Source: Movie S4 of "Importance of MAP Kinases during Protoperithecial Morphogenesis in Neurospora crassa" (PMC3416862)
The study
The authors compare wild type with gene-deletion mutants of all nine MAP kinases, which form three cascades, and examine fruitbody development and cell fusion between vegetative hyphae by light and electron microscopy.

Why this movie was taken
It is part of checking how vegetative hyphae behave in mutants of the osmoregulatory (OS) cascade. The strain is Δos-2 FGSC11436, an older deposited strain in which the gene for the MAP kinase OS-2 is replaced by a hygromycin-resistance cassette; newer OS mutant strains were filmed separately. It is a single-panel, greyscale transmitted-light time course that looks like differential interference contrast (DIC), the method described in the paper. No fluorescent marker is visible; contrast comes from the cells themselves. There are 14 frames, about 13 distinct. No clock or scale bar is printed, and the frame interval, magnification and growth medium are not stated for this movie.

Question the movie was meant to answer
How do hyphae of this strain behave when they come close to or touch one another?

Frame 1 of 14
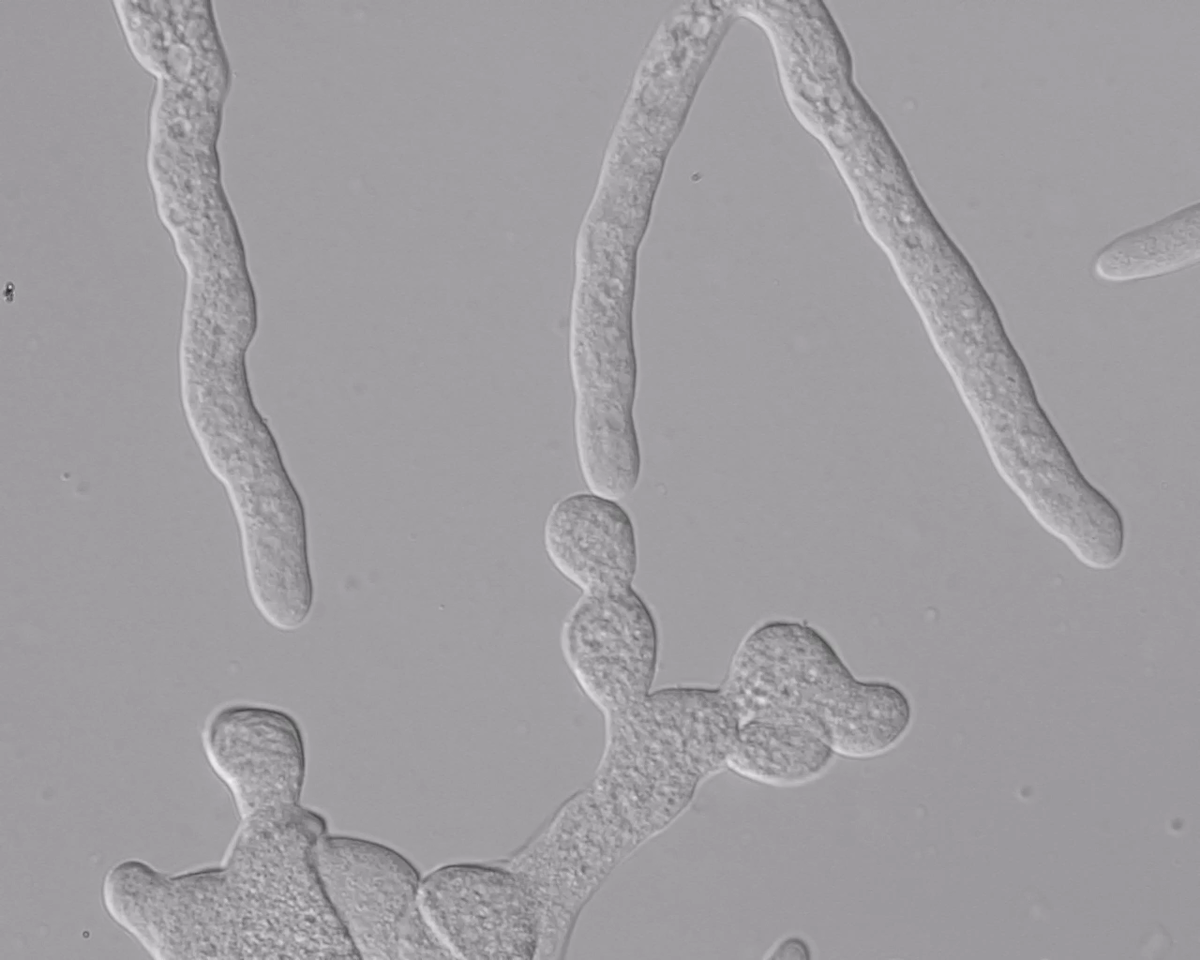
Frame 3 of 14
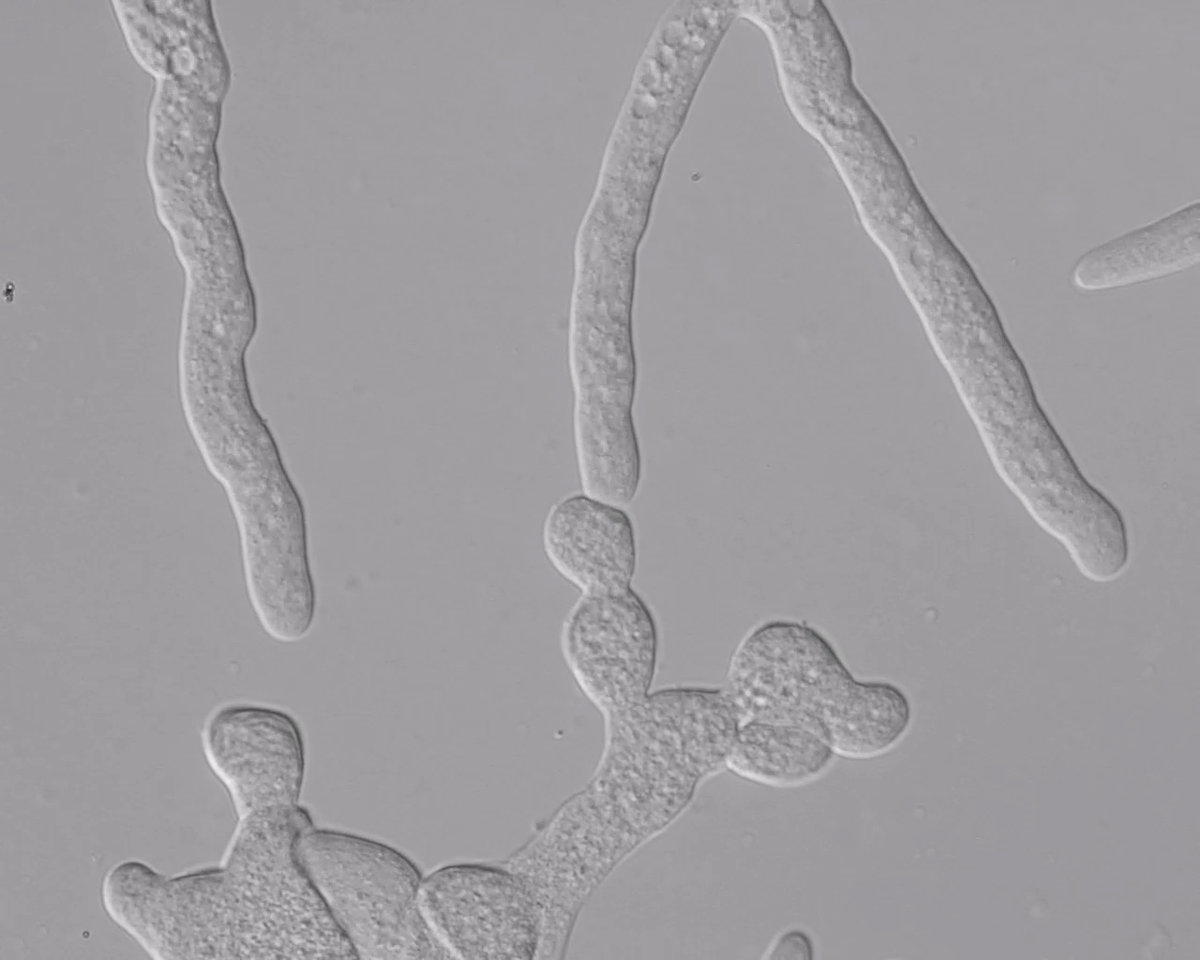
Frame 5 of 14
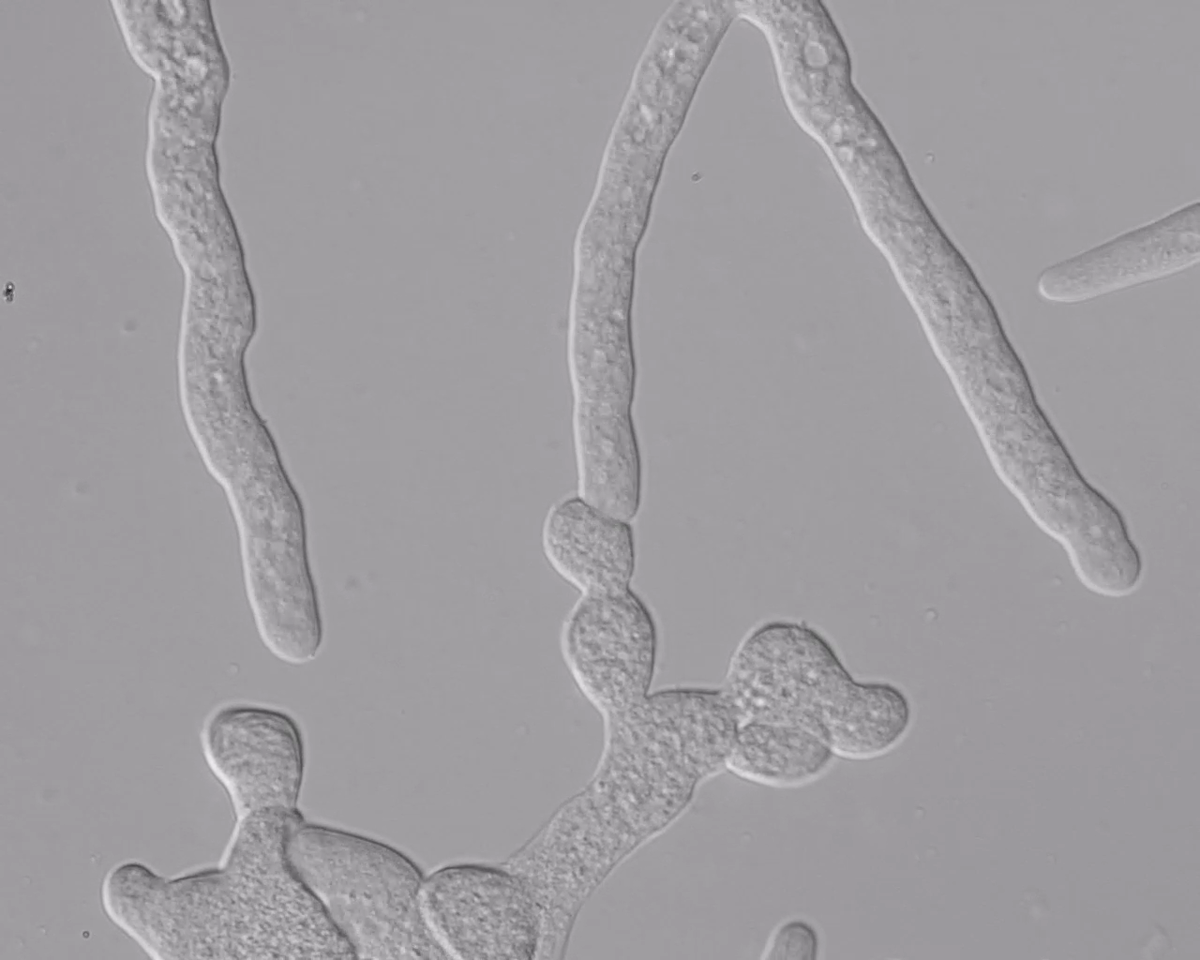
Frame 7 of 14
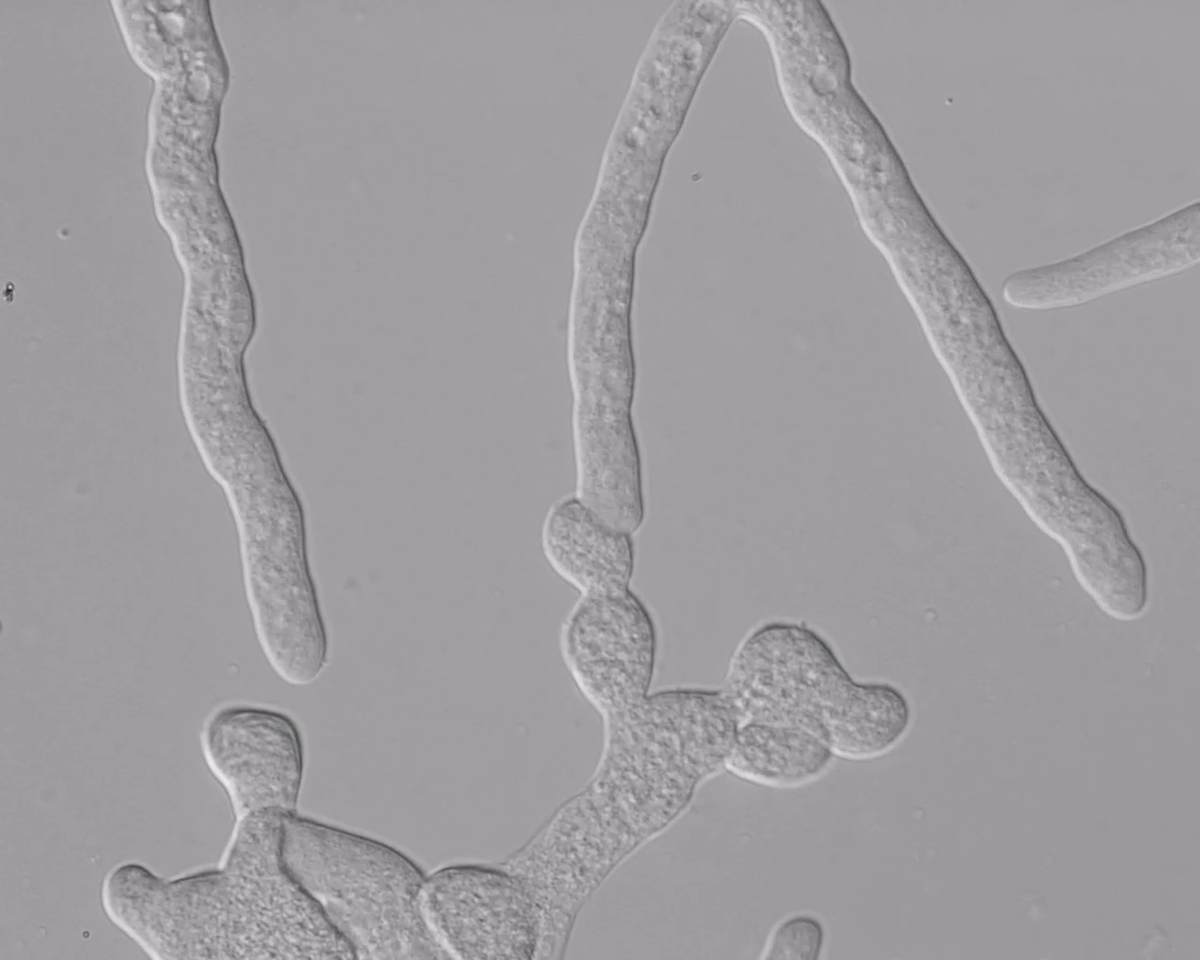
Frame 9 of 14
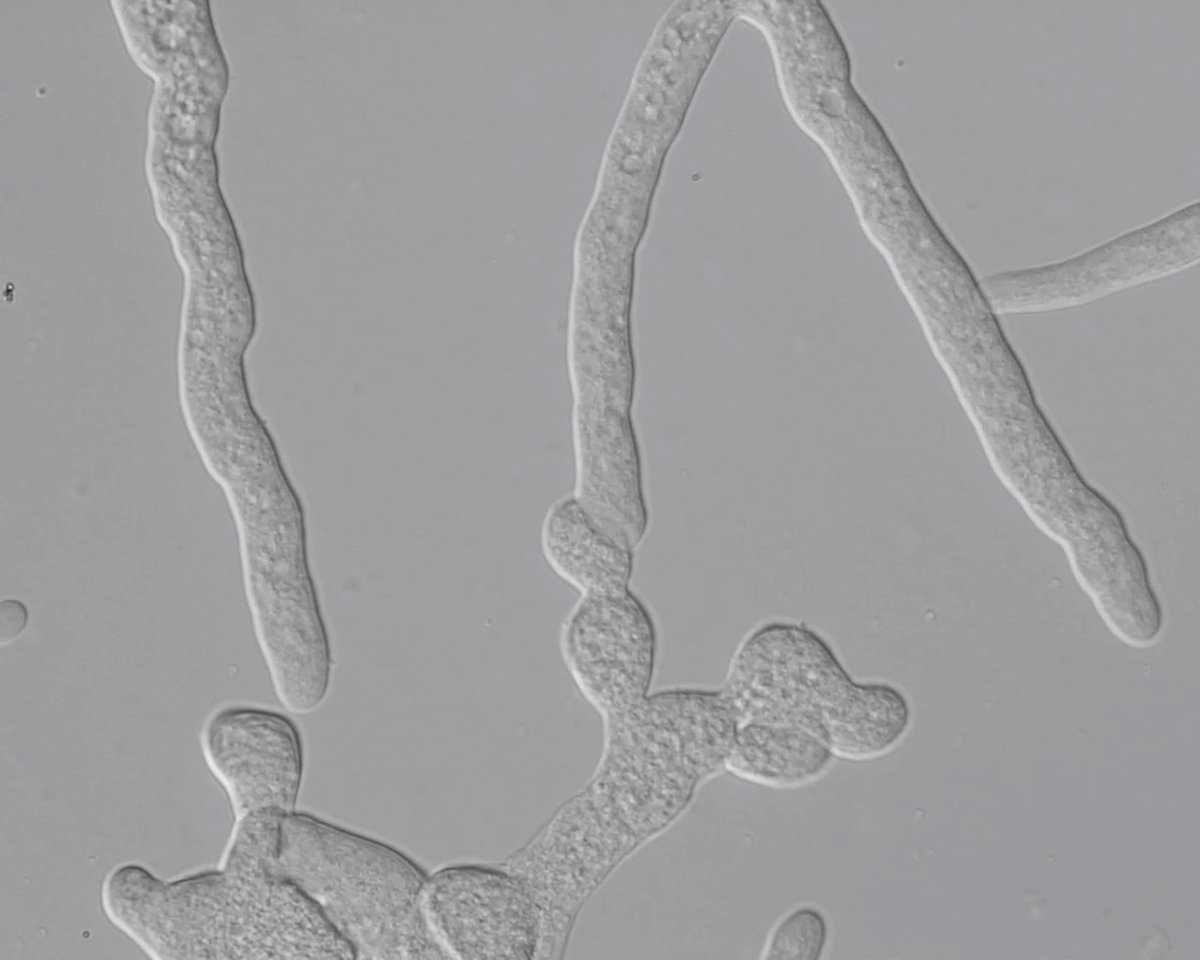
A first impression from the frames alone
The granular swollen compartments may be dead, sealed or nearly turgorless, so the bulb contacts may not test fusion at all. Seen: the granular bulbs do not extend or branch, and their internal pattern (streaks in the left bulb, refractile spots in the three-lobed end) looks nearly unchanged at this resolution, while vacuoles in the slender hyphae shift tipward. They also yield wherever a growing cell presses on them. Known: vacuoles and nuclei normally move in live, growing Neurospora hyphae, and fusion needs two responsive partners. Inference: persistent boundaries and absent response at the bulbs could reflect inactive partners rather than a defect in recognition in the strain. The smooth lobe, which does advance, would be the live exception.

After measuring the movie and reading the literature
Fungal threads appear to meet inactive neighbours
In one movie used to show that threads of a mutant fungus ignore each other, both swollen bulbs that thread tips run into have motionless contents and are passively squeezed, so they are probably inactive and possibly dead, and those two contacts say little about whether living threads can recognise each other.

What cannot be tested comes first: there is no viability dye, nuclear label, clock or recovery period, so death and turgor are inferred from behaviour in one movie.

A growing Neurospora hypha constantly moves its contents, and fusion needs two active partners. Movie S4 is offered as hyphae that ignore each other. Two tips run into swollen granular bulbs. I asked how well each patch of contents matches itself in the next frame. All 9 granular sites matched at 0.93-0.98, whereas 9 of 10 hypha sites gave 0.35-0.56 and the smooth lobe among the granular cells gave 0.34. Because mobile and frozen cells share frames, focus or compression cannot explain the split. One site had been misplaced; the true tip bulb gave mostly 0.85-0.98.

The granular cells change only where pressed. Three of three pressed compartments lost projected area: the left body to 0.84, the tip bulb to 0.92 by frame 7, and the upper left bulb to 0.87 after a tip reached it. Unpressed ones stayed at 0.97-1.02 over the same intervals. Granules in the left body are carried away from the lobe in a graded way. From frame 9 the shared wall opens and a round body enters the granular side. I read this as the live lobe bulging into a weakly resisting neighbour; a vacuole remains a real alternative.

Some measurements point the other way or are weak. Long-interval matches fall to 0.26-0.57 in pressed regions, single steps drop to 0.39, the left-bulb squeeze coincides with the round body below it, and the middle hypha later overlaps its bulb. Movies S1-S3 showed no wholly frozen compartment, but they are other strains with unmatched intervals.

The observation is confirmed, with the correction that the granular system is immobile from within but not unchanged. The interpretation is partly supported: inactivity very likely, low turgor likely, death probable, sealing untested. The claim covers only these two bulb contacts. The one contact between mobile hyphae is ambiguous: the side tip reaches its neighbour at frame 8 and is not seen beyond it by frame 13, with no visible fusion.

The paper does not mention partner viability here, although it notes hyphal lysis in os mutants without data. Its case that the strain is fusion-defective also rests on stills, germlings and failed rescue, so that conclusion stands. The nearest opened work is laser-damaged Aspergillus compartments. What is left as new is the frozen state of these partners and the invagination. The decisive test is a death dye with labelled nuclei, scoring only live-live contacts.

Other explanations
1) Living but reversibly arrested or gel-like cytoplasm: about 0.2. For: rounded, intact, no leakage. Against: area loss and invagination suggest little pressure resistance. Needs a dye or later frames; cannot be run.
2) Old living compartments that move slowly: 0.05-0.1. Against: wide compartments in S1-S3 have moving interiors, but frame intervals of S1, S3 and S4 are unknown.
3) Artefact of duplicates, drift, compression or focus: under 0.03. Against: mobile and frozen cells share the same frames. Focus changes do lower some matches (frames 10-11).
4) Tips merely slide over or under bulbs. Partly true for the middle hypha from about frame 8. Against as a full account: the true tip bulb loses 8% by frame 7, and the left bulb is visibly flattened.
5) The round body is a vacuole in a still-living granular cell: about 0.25. For: sharp outline, DIC shading opposite to hyphae. Against: arises exactly where the shared wall opens; fine texture 3.8 versus 5.6 in the lobe and 0.33 in background, not decisive because material above or below may contribute.
6) A real recognition defect also operates. Compatible; these bulb contacts cannot test it.

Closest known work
Nearest opened: PMC5519613 (Aspergillus niger compartments, keyword passages): after laser damage, septa and Woronin bodies protect the neighbour and subapical compartments can restore growth. Same: live compartment beside a damaged one. Differs: organism, deliberate damage, no growth into the damaged compartment found in passages read.
PMC3416862 (source, opened): same movie; mentions os-mutant lysis without data, reads contacts as ignoring.
PMC3068686 (keyword passages): scores fusion by organelle flow through connected hyphae; no exclusion of inactive partners found.
PMC6455062 (keyword passages): lysis during attempted fusion in Δprm-1, Δlfd-1; here the frozen state precedes contact.
PMC2694278, PMC5745230 (not opened): septal plugging after injury.
Left as new: the frozen, passively squeezed state of the partners in this movie, and the live invagination. Intrahyphal growth itself is established knowledge from memory; the searches returned no matching paper.

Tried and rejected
Boxes including walls gave falsely high values for hyphae (0.66-0.82). Hand-placed points in other movies mostly caught walls and a hole-filling mask included background; both dropped for a check. About half of S3's frames are duplicates (30 of 61 distinct), so distinct frames were used. My first 'tip bulb' site was misplaced and was remeasured. Texture could not identify the round body.
Contact between two mobile hyphae (1 in the movie): the thin side hypha advances about 18 px/frame, reaches the right hypha at frame 8, and does not emerge on the far side, about 70 px away, by frame 13. The wall line persists and no fusion or transfer is seen. Either the tip stalls or it lies hidden by the hypha; it neither clearly shows 'ignoring' nor fusion, and I draw no conclusion.

